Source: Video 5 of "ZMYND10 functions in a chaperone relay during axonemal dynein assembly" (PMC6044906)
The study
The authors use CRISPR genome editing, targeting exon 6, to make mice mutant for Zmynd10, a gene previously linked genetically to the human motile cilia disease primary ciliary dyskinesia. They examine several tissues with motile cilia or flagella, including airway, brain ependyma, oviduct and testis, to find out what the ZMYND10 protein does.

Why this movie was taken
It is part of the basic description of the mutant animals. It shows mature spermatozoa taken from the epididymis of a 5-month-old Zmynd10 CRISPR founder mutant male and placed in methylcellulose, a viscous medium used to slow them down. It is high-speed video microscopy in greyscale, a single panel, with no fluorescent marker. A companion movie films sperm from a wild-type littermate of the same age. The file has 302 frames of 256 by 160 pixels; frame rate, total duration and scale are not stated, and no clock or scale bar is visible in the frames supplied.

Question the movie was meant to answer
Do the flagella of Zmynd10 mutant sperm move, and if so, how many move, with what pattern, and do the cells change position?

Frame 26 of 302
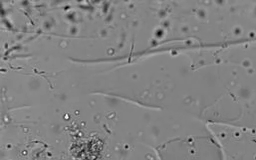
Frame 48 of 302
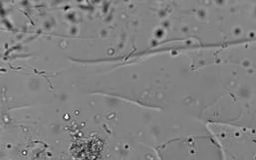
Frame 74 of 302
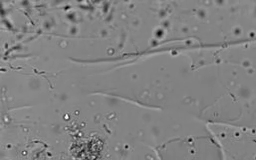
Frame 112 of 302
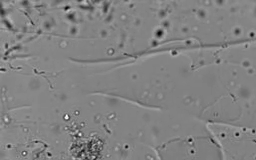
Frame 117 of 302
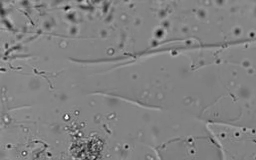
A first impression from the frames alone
The tail kink appears to change sides: the front circles about the junction while the far tail keeps roughly one direction. Seen: at frame 26 the front and tail are nearly in line. At 48–112 the tail leaves the junction folded to one side (a left turn going from head to tail). At 259–302 it is folded to the opposite side (a right turn), yet it still points broadly the same way in the field. By eye the fold goes from about 0, to about 85–105 degrees one way, and later to about 65–90 degrees the other way. This corrects the notes' emphasis on a constant one-sided kink. Inference: the head and midpiece swung right round the junction, passing a fully folded-back position near 138–158, when the faint line lay past the head. A normal midpiece–principal piece connection, with continuous outer dense fibres, should resist this. The junction may therefore be behaving as a slack or broken hinge, with the far tail held. A 180-degree roll of the cell would also swap the kink side, and the tail cannot be followed from about 158 to 250.

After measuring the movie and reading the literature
Bent mutant sperm turns nearly once in place
In one beating mutant sperm the bent front end turns through nearly a full circle while the faint tail stays on one side, so the bend appears to switch sides; a bent cell slowly rolling about a tilted tail is the likeliest reason, and nothing in the film requires a broken hinge.

Mouse sperm are long, and in viscous medium many lie partly out of focus. In this film of Zmynd10 mutant sperm only one cell beats clearly, so everything below is one cell and one turn. The first reader saw its bend change sides and suggested that the joint between midpiece and principal piece had become a loose hinge.

The side change is real. Tracking the head-and-midpiece rod in every frame gives a nearly steady clockwise turn of about 350 degrees. The tail, thought lost in mid-film, can be recovered because it flickers at the cell's own beat frequency; it exceeds five sham columns in all seven windows, least clearly at frames 130-172. The fold then runs +5, +98, +127, 180, -132, -107, -86 degrees. Well-segmented static neighbours change by about one degree.

The hinge is not required. Head and junction both circle the middle of the rod, instead of the head circling a fixed joint. The tail base swings too, from 115 to 47 degrees. The rod shortens by a third halfway round and then recovers, so it leaves the image plane. A bent cell rolling about a tilted tail axis gives all of this, and in such a view the projected fold can pass through 180 degrees while the true bend stays moderate. With phase left free, a tilted-cone path fits better than a planar rod (0.95 against 2.24 px).

The stricter test did not confirm it. A cone rolling at uniform speed predicted held-out stretches no better than a planar rod of freely varying speed with equal parameters (5.5 against 5.4 px, better in 6 of 11). So a constant bend and a uniform roll remain inferences. A bend travelling round the tail without a net roll, or a joint free in three dimensions, cannot be excluded from one view. Depth imaging or a mark on the head would decide.

A fast beat of about 6.9 frames rides on the turn, about 43 beats per turn. The paper says rare cells show 'highly aberrant flagellar movements' but describes no turn, and a supplementary panel points to this same cell as static or paralysed. One wild-type sperm measured did not make a full turn.

Rolling, spinning in place and rod-like fronts turned by an active tail are already described in mouse sperm. What is left as new is small: one near-complete one-way turn in one sperm from a possibly mosaic founder.

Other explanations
1. Active rotating (conical or helical) bending without net roll of the distal tail: about 20%. Gives the same projection; also avoids winding up a tail whose far end may touch the particle near (138,22), which moves in time with the beat. Not separable here.
2. Slack or broken hinge at the annulus with the far tail held: about 12%. For: projected fold passes through 180 deg; a joint free in 3D is not excluded, and the rigid uniform cone was not clearly favoured in held-out tests. Against: a planar hinge would keep rod length constant, but it falls by a third; the tail base also moves; both sides of the joint move at the beat frequency. No structural test is available.
3. Late thin line is another cell, or ends were swapped in tracking: about 2%. Against: the line is coherent with this cell's beat, present in all 7 windows above sham, and head is at the bottom at start and end.
4. Drift, current or codec artefact: about 1%. Against: static neighbours.

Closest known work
PMC4354980 (opened, passages), nearest: mouse sperm roll about the long axis in time with the beat, and loosely head-tethered sperm spin in place. Same: turning in place, bend side depends on cell orientation. Differs: normal sperm; tethered cells spin rather than roll.
PMC5362262 (opened, passages): CatSper-zeta null sperm have a rigid proximal flagellum turned by the active distal tail like a propeller-driven rod; normal sperm sweep a 3D cone. Nearest mechanical analogue, different gene.
PMC6023239 (opened, passages): large out-of-plane movement, rolls alternate in sense; here about 350 deg one way.
PMC7909641 (opened, passages): human preassembly mutants including ZMYND10, immotile sperm.
PMC5895051 (opened, passages): another Zmynd10 knockout; no sperm movement found in passages read.
PMC10453820 and PMC10319328 (search results only): annulus/junction defects, relevant to the hinge rival.
Left as new: one near-complete one-way turn in one Zmynd10 mutant sperm.

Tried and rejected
Threshold tracking failed where the strand crosses the cell; replaced by line-template fitting. Averaging did not show the tail at 171-235; the beat-frequency map did. The uniform rigid cone as a quantitative proof was dropped after it failed to beat a same-size planar model on held-out blocks. Focus by profile width was uninformative. Beat rate against wild type (about 6.9 against 29-33 frames per beat) was not used, since no frame rates are given.

